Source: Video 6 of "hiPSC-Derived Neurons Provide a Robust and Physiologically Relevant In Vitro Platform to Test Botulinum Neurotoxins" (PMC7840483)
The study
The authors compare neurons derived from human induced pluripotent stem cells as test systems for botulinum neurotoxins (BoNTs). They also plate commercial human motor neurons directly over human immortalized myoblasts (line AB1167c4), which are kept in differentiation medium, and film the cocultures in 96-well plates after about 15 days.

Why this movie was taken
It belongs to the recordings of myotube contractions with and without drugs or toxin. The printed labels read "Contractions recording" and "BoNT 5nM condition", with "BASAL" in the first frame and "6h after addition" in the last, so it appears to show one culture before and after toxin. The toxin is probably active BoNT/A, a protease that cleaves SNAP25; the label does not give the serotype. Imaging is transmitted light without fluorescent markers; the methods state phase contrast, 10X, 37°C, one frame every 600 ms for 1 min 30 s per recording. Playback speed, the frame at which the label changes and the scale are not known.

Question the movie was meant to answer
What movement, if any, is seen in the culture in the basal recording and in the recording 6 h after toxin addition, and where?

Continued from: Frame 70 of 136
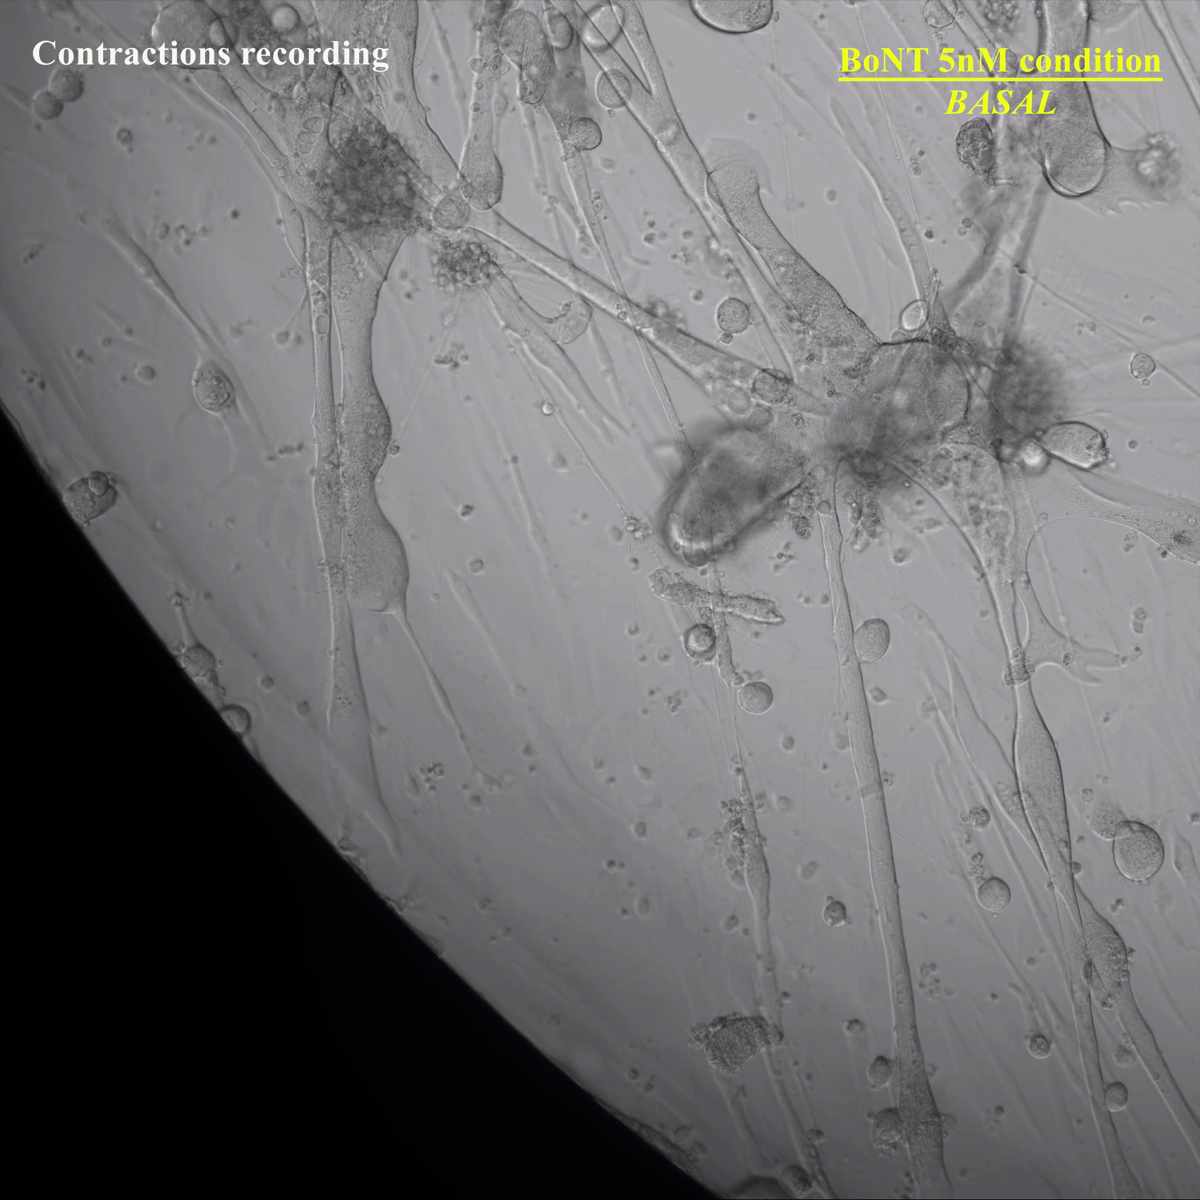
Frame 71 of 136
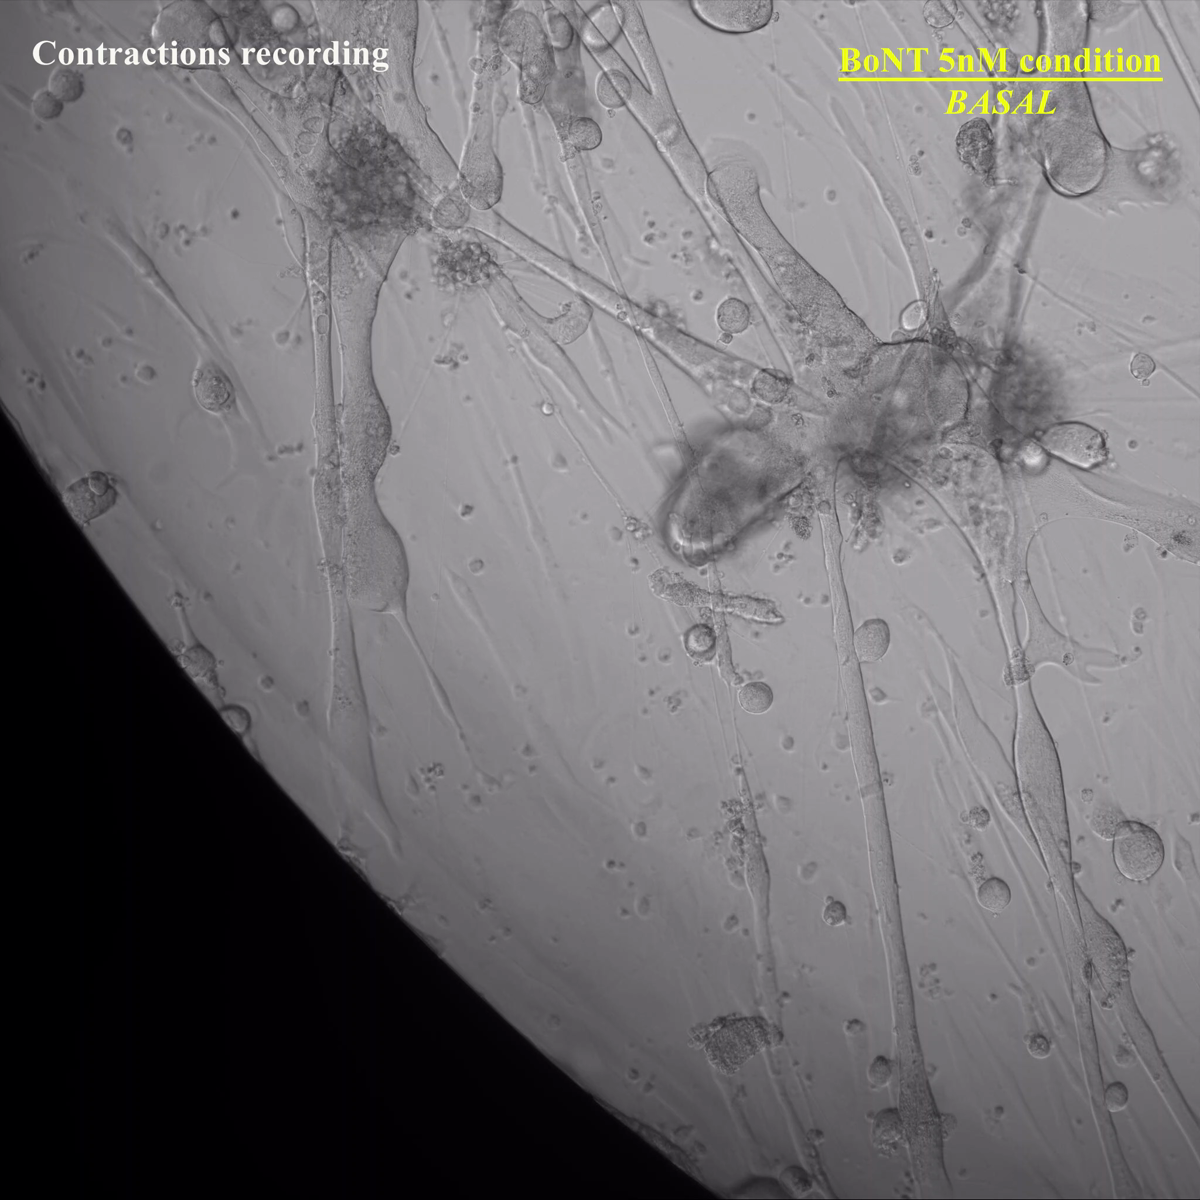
The myotubes remain at rest across this single step, still in the basal recording. The swollen myotube near the well edge is where a small pull should show most easily, yet its two bulges, blunt end and thin tail stay in register with the neighbouring fibre and with the loose cells around them. Neither the central clump nor its lobe moves.

Two consecutive frames are the closest sampling available here, and they catch no shortening or relaxation under way. If they are about 600 ms apart, a slow contraction lasting several seconds would probably have to be very weak to go unnoticed at this moment, but a brief twitch could still be missed. The result adds no evidence for nerve-driven activity, and it does not show that transmission is absent.

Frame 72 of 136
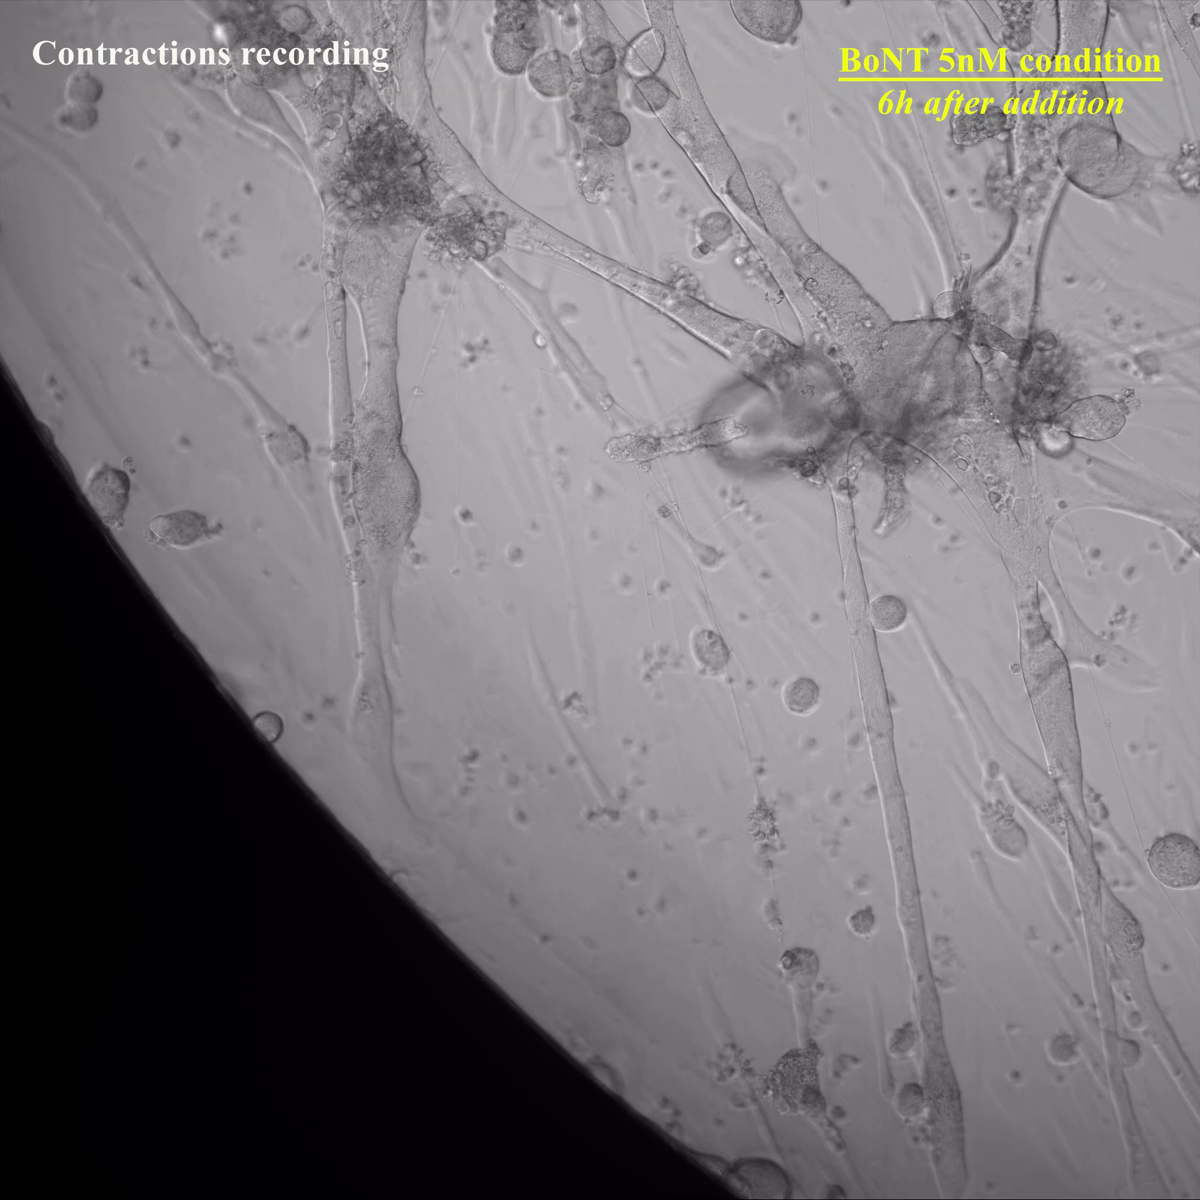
The same culture is now seen 6 h after BoNT addition, so the differences here built up over hours and are not a twitch. Several weakly held muscle cells have remodelled or detached. The swollen myotube near the well edge has lost its thin tail and blunt end and pulled back toward its clump as a single bulge, while the neighbouring fibre still reaches the well wall. The lobe has swung up against the central clump, and a granular rod of the same length and texture as the earlier fragment now lies against it, turned to a new angle. Below it, a thin fibre survives mainly as separated beaded and rounded pieces. The thicker myotubes persist, including the long one between the two clumps that twitched before, with only a small shift of the whole field.

Retraction probably reflects actomyosin tension overcoming poor adhesion, possibly including contractions between recordings, or handling. SNAP25 cleavage in nerve terminals would not directly cause it, and the study's untreated culture also remodels over 6 h, with cells rounding up or shifting, so toxin is not needed to explain it. Six hours may allow terminal intoxication, but whether muscle moves now requires the following frames.

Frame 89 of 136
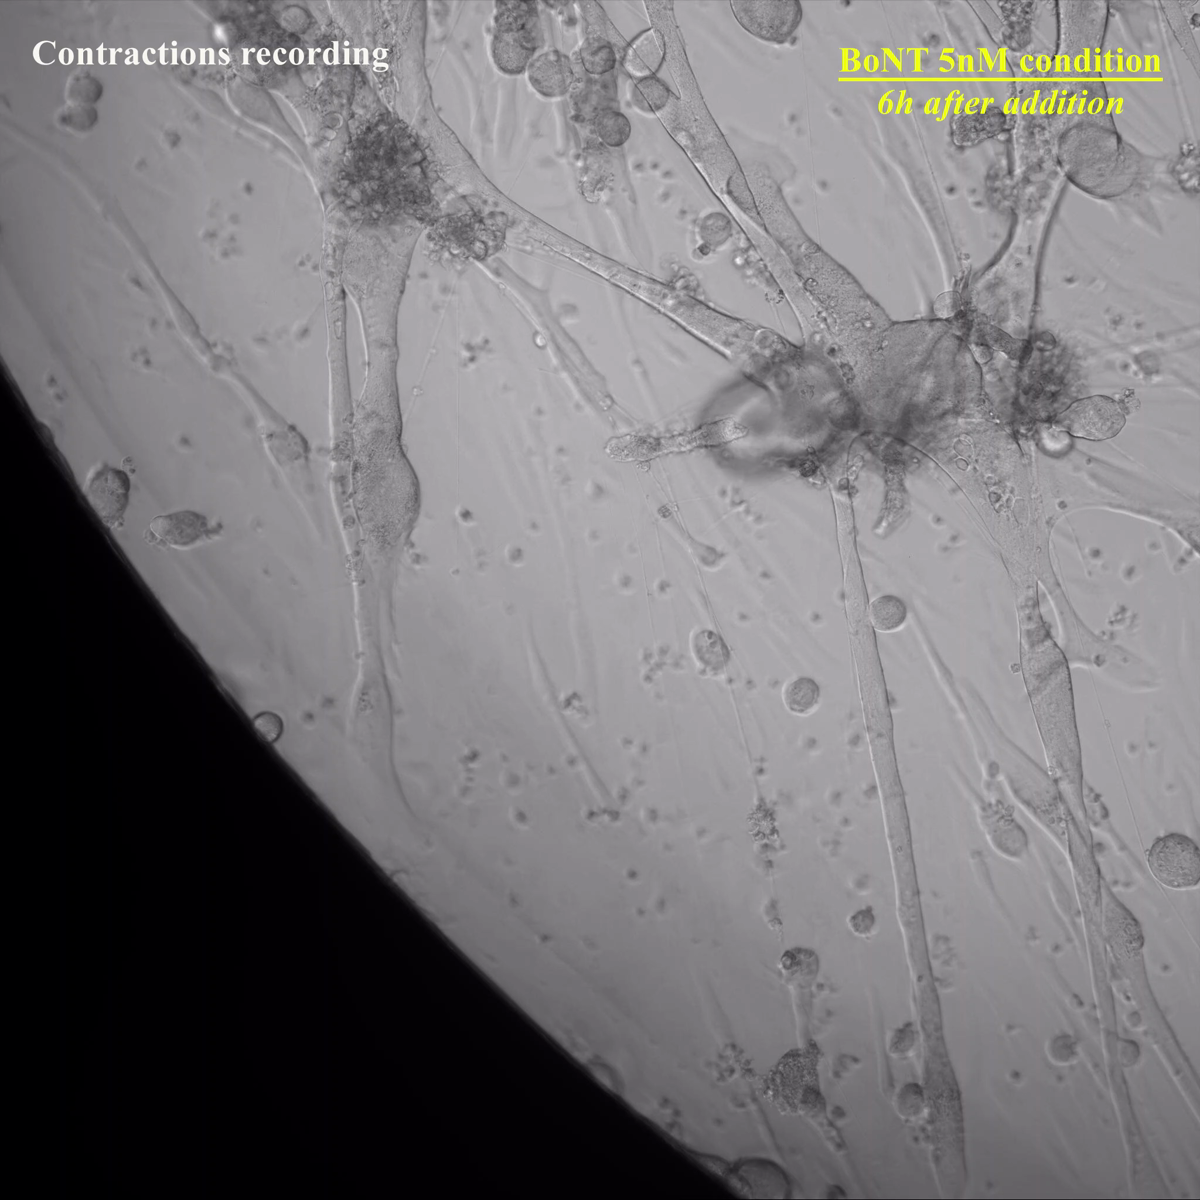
The network that twitched before toxin is now almost still, but the muscle is not silent. The long myotube between the clumps and the small satellite clump at its end give one faint jerk at frame 75, about a third of that myotube's largest basal shifts. The lobe barely moves. A different muscle group, the spindle-shaped bundle running from the far side of the central clump, away from the well wall, now twitches: it slides briefly along its length, away from the clump, at frames 77 and 88. Nothing could be detected in that bundle during the basal recording.

The weaker pull on the original network is what SNAP25 cleavage in its terminals would predict. The new twitches show that some myotubes can still contract. Terminals that the toxin has not yet silenced could drive them, or the muscle could fire by itself, which BoNT should spare. The retracted myotube near the well edge stays still, so the remodelling seen across the 6 h gap is not visibly continuing there.

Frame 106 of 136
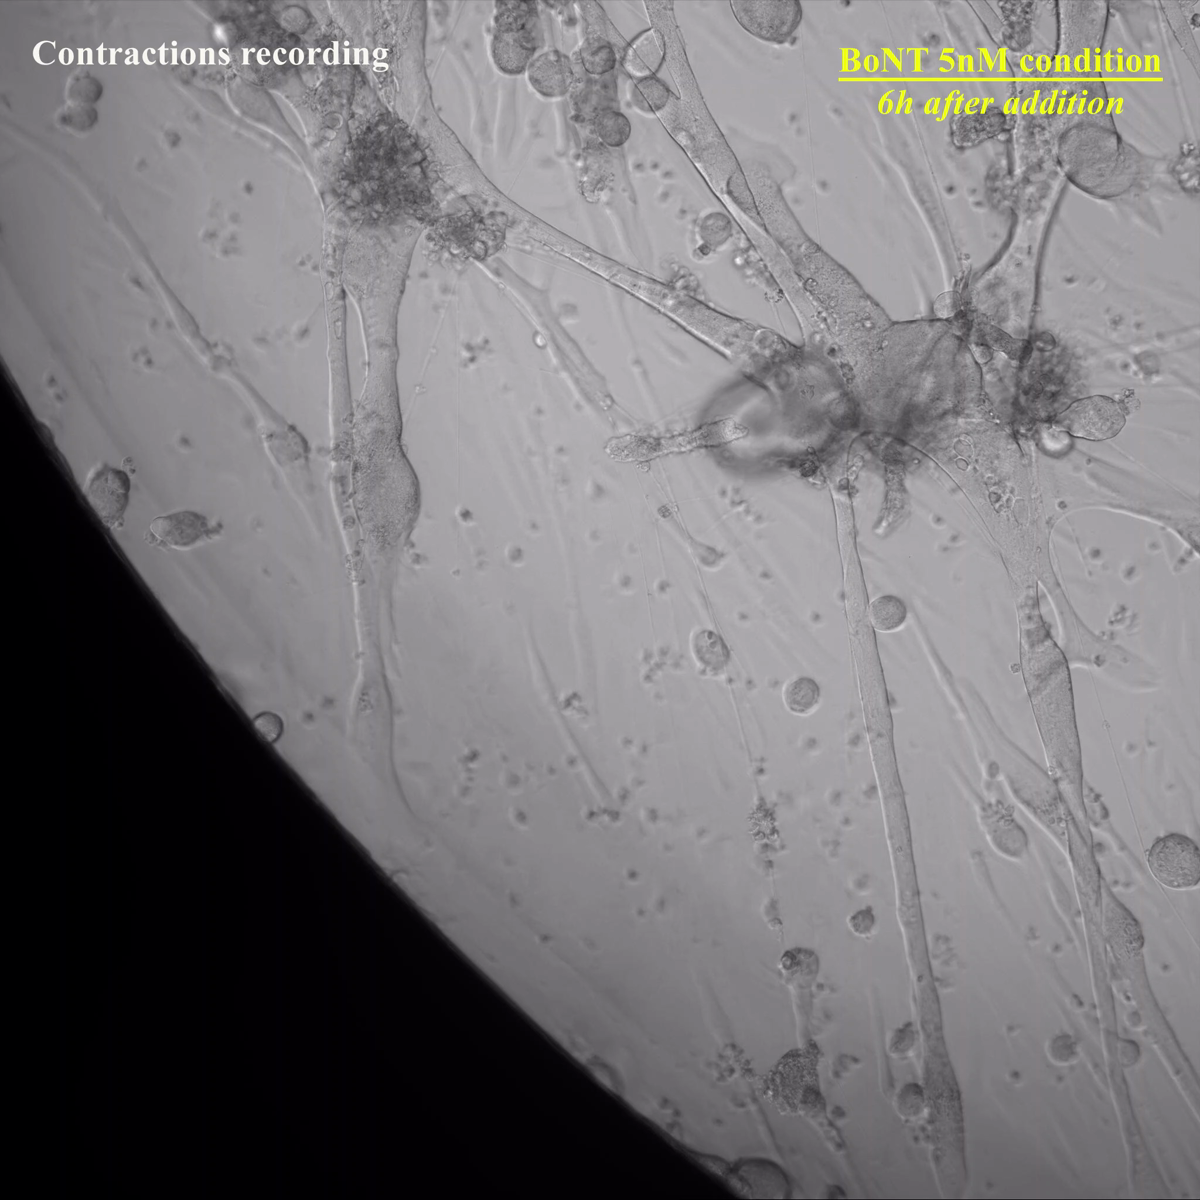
The bundle beyond the central clump twitches again, clearly at frame 95 and faintly at frame 105, while most of the other myotubes stay at rest. At frame 95 the bundle again slides away from the clump and is back in the next frame, as a brief contraction should be. One frame earlier, at 94, the long myotube between the clumps and its satellite clump give another faint jerk, 19 frames after their last one. The two groups do not move in the same frame, so they probably have separate triggers.

The original network is therefore weakened rather than wholly silent, and muscle excitability survives in at least part of the culture. A partial block of acetylcholine release could leave such rare, small twitches, and so could weak self-driven firing of the muscle. The fibre ending in a flattened foot at the well wall and the retracted myotube hold their positions, with neither contracture nor further detachment under way.

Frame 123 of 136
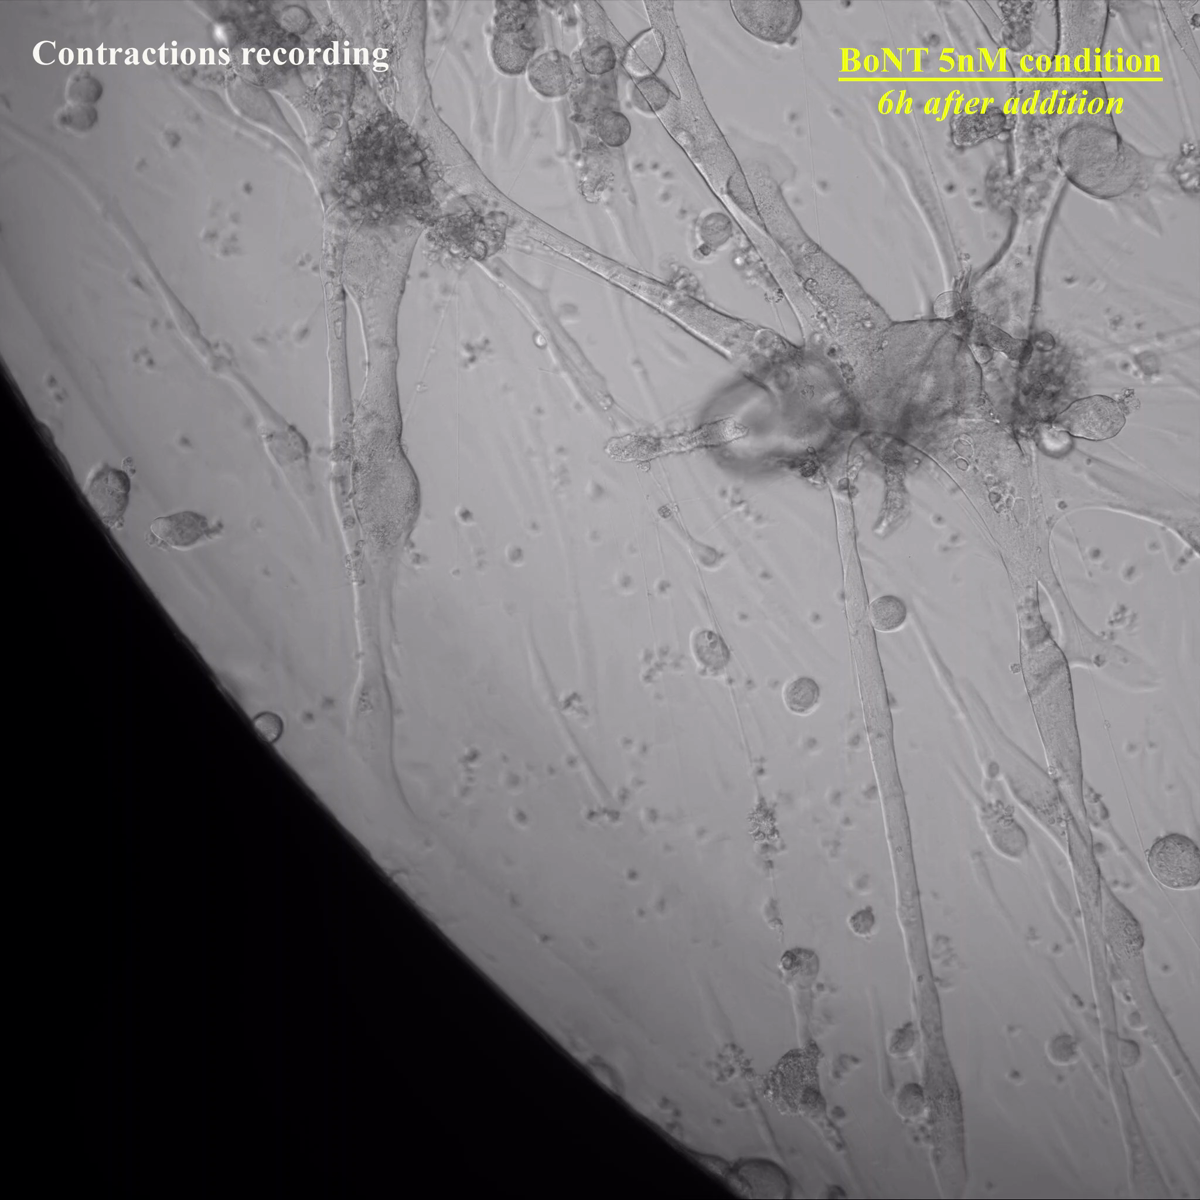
The far-side bundle now twitches more often: clearly at frames 109, 111 and 121, with a smaller event at frame 107. Each displacement along the bundle lasts about one frame and reverses, and the rest of the field does not move with it, so this is contraction rather than a stage shift. The long myotube between the clumps gives one still fainter jerk at frame 114, and the lobe stays essentially still.

The muscle is thus able to shorten 6 h after toxin, which argues against general loss of excitability or of the contractile machinery. The original network's reduced response fits a block of transmitter release at its contacts, but it also paused before toxin, so a spontaneous lull remains possible. The active bundle may receive terminals that are not yet intoxicated. Self-driven twitching is less likely if these myotubes behave like those of the same line grown without neurons, which did not contract (PMC8647380). The retracted myotube near the well edge remains still.

